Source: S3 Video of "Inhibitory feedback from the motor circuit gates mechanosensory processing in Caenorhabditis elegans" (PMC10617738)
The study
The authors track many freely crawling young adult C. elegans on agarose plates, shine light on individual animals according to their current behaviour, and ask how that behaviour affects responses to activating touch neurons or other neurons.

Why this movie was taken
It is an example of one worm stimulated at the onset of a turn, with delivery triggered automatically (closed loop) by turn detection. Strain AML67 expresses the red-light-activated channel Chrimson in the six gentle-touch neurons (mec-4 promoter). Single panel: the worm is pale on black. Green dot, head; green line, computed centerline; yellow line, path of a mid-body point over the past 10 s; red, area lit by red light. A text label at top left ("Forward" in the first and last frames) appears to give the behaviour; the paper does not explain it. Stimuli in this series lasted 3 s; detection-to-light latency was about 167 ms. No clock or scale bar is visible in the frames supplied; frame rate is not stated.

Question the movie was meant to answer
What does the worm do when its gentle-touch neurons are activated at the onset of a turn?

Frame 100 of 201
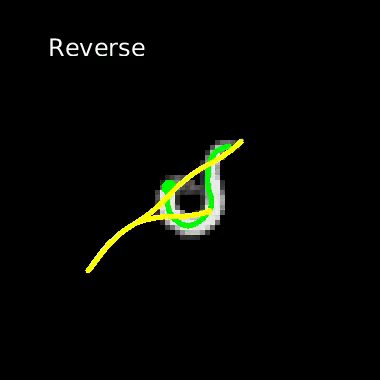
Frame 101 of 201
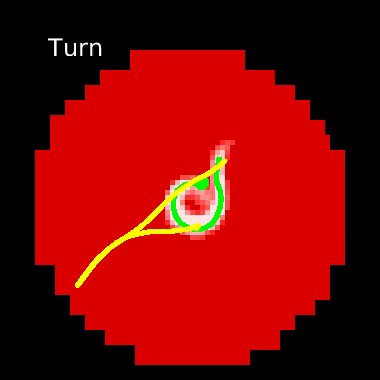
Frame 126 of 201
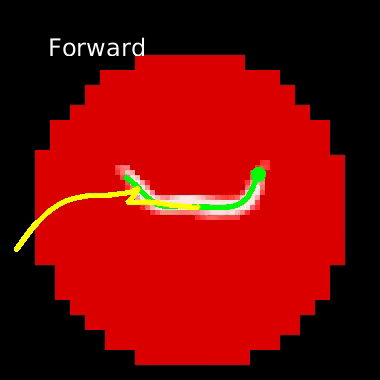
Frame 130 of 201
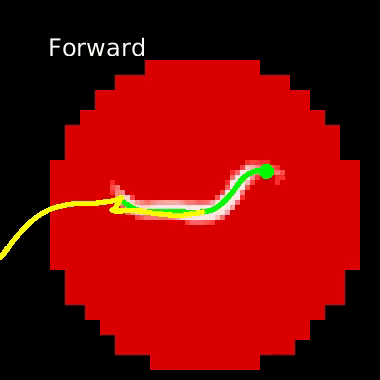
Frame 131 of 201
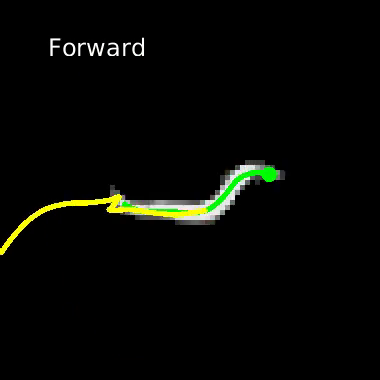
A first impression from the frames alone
One half-wave on the omega side is nearly missing just after the turn, during the light. Frames: at 115 the omega bend is in the rear and an opposite bend is in front. The next bend on the omega side should be comparable, but at 121 it is only a shallow ripple. The following opposite-side bend at 126 is strong, near a right angle. The flat stretch forms most of the rear body at 130-132, and omega-side bends are clear again by 138. Inference: neck muscle or motor neurons on the omega side (SMD, RIV) may be refractory after the deep contraction, or touch-neuron input may weakly recruit RIM-type suppression of head swings without starting a reversal. The second would be a hidden, sub-threshold touch response.

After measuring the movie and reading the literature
One weak body bend after a sharp turn
As this one worm straightens out of a sharp turn while its touch neurons are lit, a single body bend toward the turn's inner side starts weakly and fades before reaching the tail, but a similarly weak bend occurs in an unlit, ordinarily crawling worm, so the cause cannot be told from one event.

A crawling worm passes bends from head to tail, alternating sides. After a reversal this animal makes a deep omega turn, and red light activates its touch neurons from the onset of the turn (frames 101-130). It does not reverse; it leaves going forward. The first reader noticed that the next bend on the inner side of the turn is almost missing.

That is real, as one event in one worm. The bend is a low crest at frames 115-122 that vanishes, leaving the rear half flat at 130-132. From the drawn centreline it holds about 12 degrees, against 63-95 for this worm's six complete bends before the light. A second measurement from body pixels agrees and refines the picture: 30-38 degrees in the neck, shrinking to 5 by frame 123, then gone as the neighbouring bends on the other side merge. It starts at about half size and fails to travel. The rhythm does not stop, and the next inner-side bend, begun just before the light ends, is ordinary.

Why it happened is untested: no movie here shows matched exits with dim light, without retinal or without tyramine. Three other exits can be compared, and none shows the near-loss (0 of 3). In S1, another worm lit at a turn has weaker inner-side bends (33 degrees against 60-113), but they reach the rear, and its same-side bends are also small long after the light (28 degrees). In S2, after the light, and S5, under blue inhibition in another strain, the inner-side bend is the stronger one (76 against 52, 83 against 48). That counts against an obligatory refractory period. It leaves a touch effect open, but two against two, unmatched, is weak.

The main caution is the base rate. In unlit forward crawling 3 of 39 bends, from five worms, are 25 degrees or less, and one in S2 (frames 49-63) is about as small as this one. Against my reading, none of this worm's own 13 unlit bends is that small, and S2's weak bend did not vanish. I still favour chance variability as the head rhythm restarts (about 60%). A light-independent bias after omega turns, known as an average from PMC5030097, comes next; a hidden touch response is possible but poorly supported.

The source paper's figures of this strain plot reversal probability, stimulus intervals and speed, not bends on exit. I found no report of this exact event; weak bends and post-turn asymmetry are of a known kind. The authors' many turn-triggered events, bright versus dim, could settle it.

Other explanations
1. A light-independent counter-bend or residual dorsoventral bias after omega turns (about 22%). For: a published mean post-omega reorientation opposing that of the reversal, attributed to lingering tyramine (PMC5030097); S1 weakness lasts two cycles. Against: 2 of 2 exits without touch light (S2, S5) have the stronger bend on the omega side; in S3 only one half-wave is affected.
2. Sub-threshold touch response, e.g. RIM/tyramine on neck muscle (about 10%). For: 2 of 2 exits under touch-neuron light (S3, S1) have the weaker omega-side bend, 0 of 2 without it (a split expected 1 time in 6 by chance, my calculation). Against: strain, light colour and timing differ between the groups; in S1 same-side bends are also small long after the light (28 deg, frames 621-687), so that asymmetry may be the worm's own; opposite-side bends stay strong, while tyramine is described as suppressing head movement during reversal (PMC3614513); the next omega-side bend begins at 129-130 with the light still on. No retinal-free or dim-light turn exit is available.
3. Refractory omega-side neck neurons or muscle (about 5%). For: side and timing. Against: strong omega-side bends after deep turns in S2 and S5; here the bend is present in the neck and fails further back.
4. Tracking artefact (about 3%). Against: body-pixel skeleton agrees; visible in raw frames.

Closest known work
Nearest: PMC5030097 (opened, passages): posture tracking of 91 heat-evoked escapes; the post-omega phase has a mean reorientation of -0.12 pi, attributed to lingering tyramine. Same: side asymmetry after an omega turn. Different: a population mean after heat shock, no single fading half-wave, no touch-neuron light. Left as new: only the description of this one fading bend in this one lit exit.
PMC11326294 (opened, passages): RIV peaks in ventral turns and stays high for about 10 s of the following run. Same time window; steady RIV activity would not by itself predict a weaker bend on the turned side (inference).
PMC3614513 (opened, passages) and PMC8932558 (opened, passages): tyramine and FLP-18 in head suppression, omega depth and the later run. Different: suppression is during reversal; no exit half-waves in the passages returned.
PMC11460506 (opened, passages): turn gating; the passage returned covers tracking only.
PMC8560089, PMC4854516, PMC6010301 (search openings only): leads on head rhythm and bend depth, not tests.

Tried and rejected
Tracking fault: rejected by independent body skeleton. Repeated or spliced frames: none identical. A skipped cycle: rejected, neck peaks continue with a shorter cycle. Exceptional steering bias: not found. Universal weakness after omega turns: not in S2 or S5. Unique to lit turns: a similarly weak bend exists in unlit S2 crawling. Other worms in the S1 field are about 15 pixels long (scale bar), too small for curvature. Dorsal or ventral identity of the omega side cannot be read. Limits: angles depend on threshold and body range (12 deg by drawn line, 38 falling to 0 by skeleton); coiled frames 99-109 were interpolated; many S1 frames had centreline lengths off by over 20% and were interpolated, so the S1 angles are rougher; the 39 base-rate half-waves come from only five worms and several strains.

